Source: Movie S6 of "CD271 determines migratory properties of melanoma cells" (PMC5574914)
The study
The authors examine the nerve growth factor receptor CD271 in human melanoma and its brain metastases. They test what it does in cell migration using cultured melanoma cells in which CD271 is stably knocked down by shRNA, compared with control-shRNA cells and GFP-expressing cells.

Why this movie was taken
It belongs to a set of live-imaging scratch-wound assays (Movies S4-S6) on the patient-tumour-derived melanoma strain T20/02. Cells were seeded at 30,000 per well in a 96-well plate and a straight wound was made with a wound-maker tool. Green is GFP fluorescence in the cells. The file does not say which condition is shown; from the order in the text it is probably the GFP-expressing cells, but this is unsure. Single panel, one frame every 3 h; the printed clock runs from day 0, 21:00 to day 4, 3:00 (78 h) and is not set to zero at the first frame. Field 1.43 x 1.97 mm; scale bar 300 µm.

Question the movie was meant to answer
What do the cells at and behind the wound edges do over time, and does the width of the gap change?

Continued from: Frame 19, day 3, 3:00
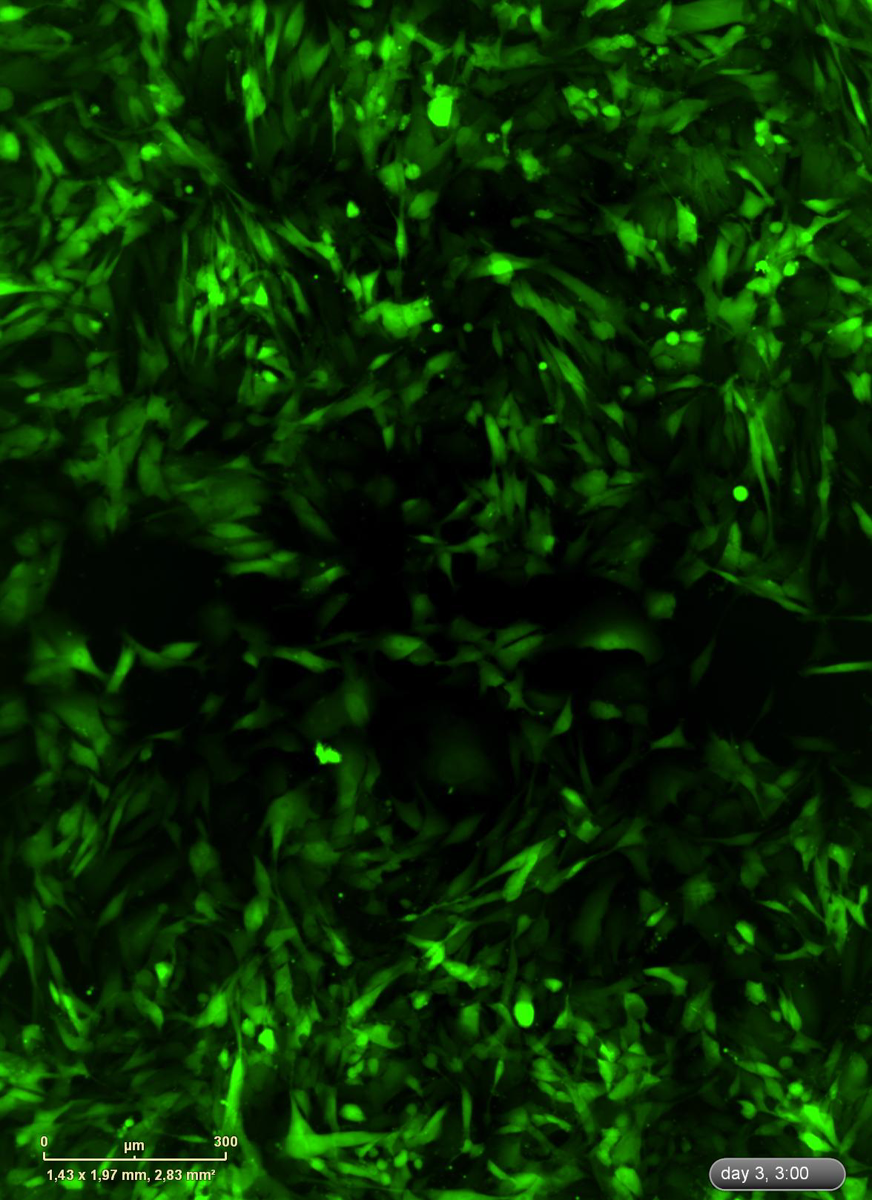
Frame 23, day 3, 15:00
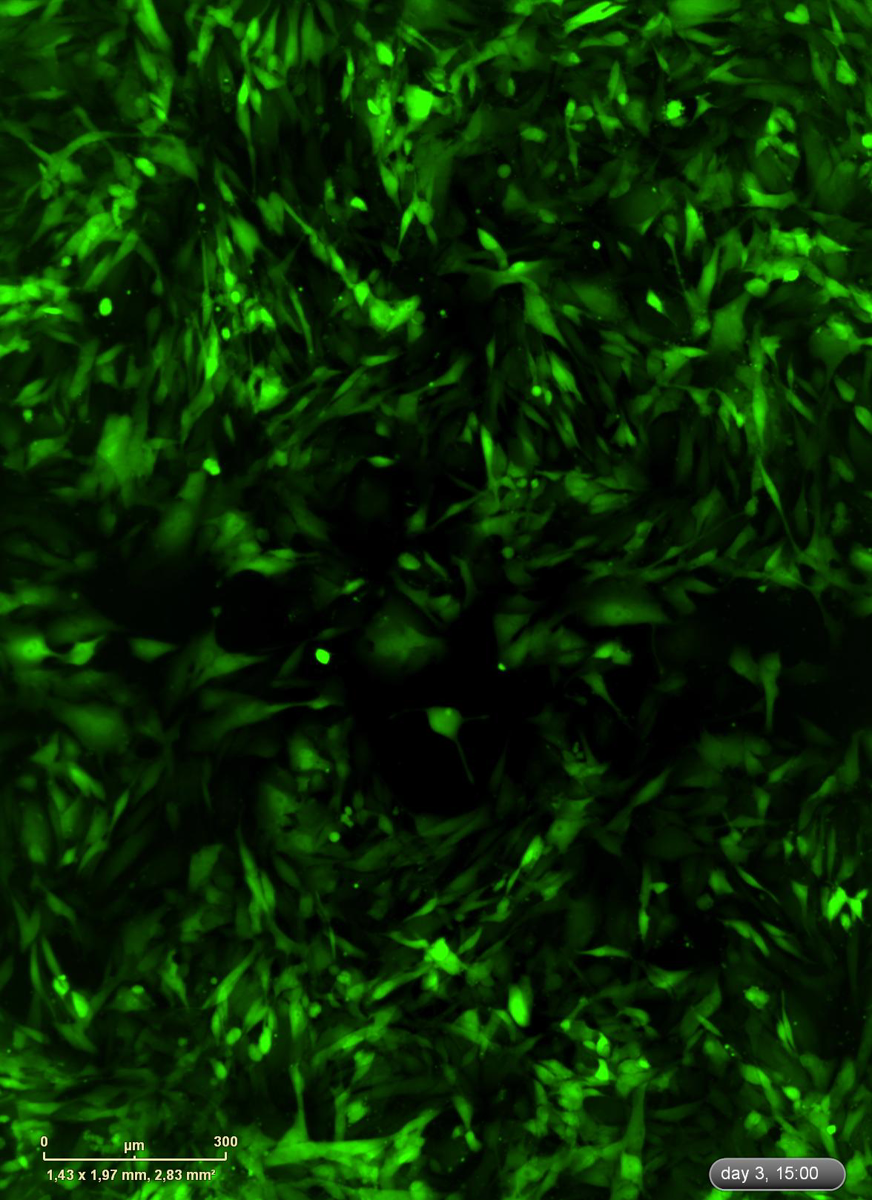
The melanoma cells keep reducing the remaining pockets on both flanks, but mid-wound they reopen ground they had bridged. The left pocket shrinks to roughly 100-120 µm deep as cells line its lower edge, and two neighbouring spindle cells come to lie side by side in the right one. The central chain breaks while an elongated cell below it crawls about 130 µm toward the upper side and spreads into a broad polygon, leaving a hole beside it over 200 µm long.

Much of that hole is the territory of the large, flat cell that entered from the lower side. It still lies spread there at 12:00, with a sharp, rounded clear border around it. By 15:00 a compact, brighter cell with three thin processes sits at the same place. Most probably the flat cell lost adhesion at its margins and contracted, leaving retraction fibres and bare substrate, though replacement within 3 h is possible.

Turnover continues. A bright body at the upper-left front fragments by 9:00 and is gone by 12:00, consistent with apoptosis. A round cell in the gap stays round for 9 h, too long for ordinary mitosis, so it is probably dying or detached. Bright rounding is not always fatal, however: nearby, one rounded cell re-spreads, and in the right pocket a spread cell is replaced by bright lobes at 9:00 and by a spread cell again by 12:00, with no extra daughter seen.

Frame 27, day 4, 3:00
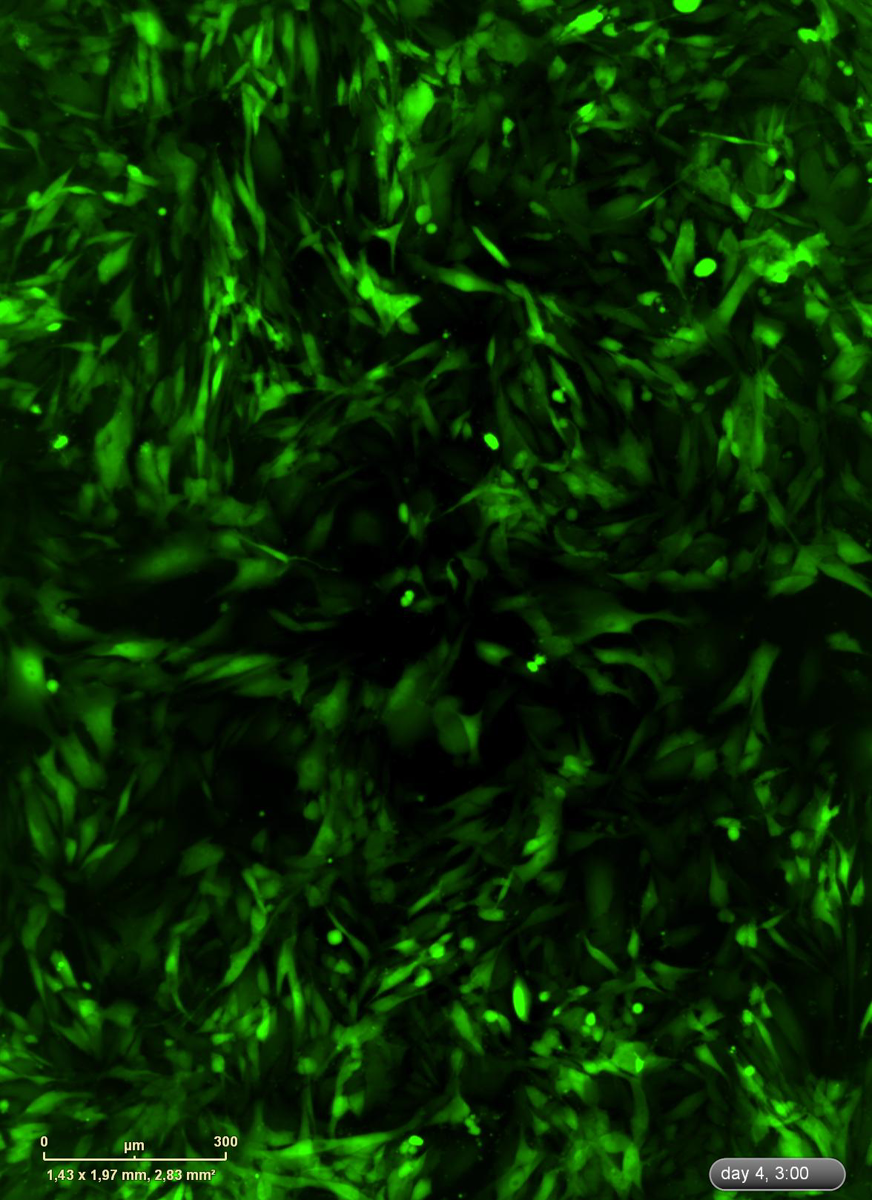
The melanoma cells refill most of the mid-wound hole by rearranging cells already there. The broad polygonal cell moves back about 100 µm into the hole. The compact cell loses its long thin processes and by 21:00 forms smooth, rounded lobes with a small bleb, then lies beside the polygon as a broader oval. It has not fragmented, so it may be re-spreading, but the lobes could also mean failing adhesion or early death.

In the left pocket, a large, dim cell from the upper front moves in by roughly 80 µm, rounds, then stretches along the wound, leaving a slit. Behind it, spindle cells line up more strongly in streams pointing toward the gap, probably aligned by crowding. The right pocket stays partly open. A sparse patch also appears behind the lower front, so some filling is redistribution.

The long-lived round cell becomes irregular at 21:00 and is gone by 0:00, supporting death or detachment. New two-lobed bodies in the gap at 3:00 could be daughters or dying cells.

Over 78 h, a gap of about 750 µm has become scattered pockets, typically about 100 µm across. It is broadly bridged but still sparser than the crowds behind: detectable cells cover about 60% of it against over 80% there. Individual migration did most of this; the contribution of division is unresolved.

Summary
The melanoma cells invade the wound mainly by crawling in one by one, with neighbours filling in behind. At day 0, 21:00, two ragged populations face each other across about 750 µm. By day 1, 3:00 they have spread from clumps into spindles and polygons, probably through re-adhesion. By day 1, 9:00 scouts lead both fronts at roughly 15-30 µm/h, and one very large, flat cell then reaches about 50 µm/h, presumably by actin protrusion, traction and rear retraction, though none of that machinery is labelled. Scouts pause, turn and reverse, while followers make the ground gained more lasting. Single-cell chains first bridge the gap by day 2, 9:00 and form a broken mid-wound line by day 3, 3:00, but from day 2, 18:00 rearrangement replaces most net closure. The line partly breaks by day 3, 15:00, as one cell moves off and the large, flat cell probably contracts, then local cells partly refill it. By day 4, 3:00 scattered pockets remain. The interiors stay populated, which suggests division, or cells spreading, offsets emigration. Rounded pairs hint at division; fragmenting bodies suggest continuing death, although some bright, lobed or rounded cells appear to re-spread.

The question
The movie answers this clearly for width and edge behaviour, but only partly for mechanism. The longest cell-free stretch, taken along the wound, falls from a median of about 750 µm (day 0, 21:00) to 410 µm (day 1, 15:00), 230 µm (day 2, 9:00), 150 µm (day 2, 18:00) and 105 µm (day 4, 3:00). The total uncovered width falls by more than half in the first 45 h, but only from about 340 to 290 µm in the last 33 h. The wound is therefore bridged but incompletely filled, and dim cells may hide in the pockets. Edge cells elongate, detach and wander inward (day 1, 9:00); cells behind spread, follow and, in places, align. Sampling every 3 h cannot separate division from migration. GFP brightness appears rescaled in each frame, so its level over time is not informative. With the condition unconfirmed and no comparison well in view, the movie says nothing about CD271's effect.

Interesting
1. Bridges form and then break. Cell contacts across the wound may be too weak to hold, or contact may redirect crawling. In neural crest cells, the lineage melanoma comes from, cells meeting through N-cadherin turn their protrusions away and pull the junction apart (PMC4552721). I am confident of the reversals, not of the cause. Imaging every 5-10 min with labelled N-cadherin and actin, plus N-cadherin blockade, would test this.

2. Upper-side cells align in streams pointing toward the gap. The left stream is already visible on day 1 and becomes clearly stronger between day 3, 15:00 and day 4, 3:00, just as net closure has slowed. Crowding or a shared matrix could orient the cells. The alignment is fairly clear; guidance of followers is a guess. Measuring orientation and tracks at several seeding densities, with fibronectin staining, would separate these.

3. One dim, flat cell, about 100 µm across, can be followed from day 1, 9:00 to day 3, 12:00. It is the fastest mover noted early on, reverses, settles among neighbours that bend around it, and is then replaced by a compact cell with thin processes, probably itself contracted. It may be polyploid, like the giant cells described in stressed tumours (PMC8435787), or simply unusually thin. I am fairly confident it is one cell, not of its ploidy. Membrane and DNA labels with confocal stacks would show thickness, attachment and ploidy.

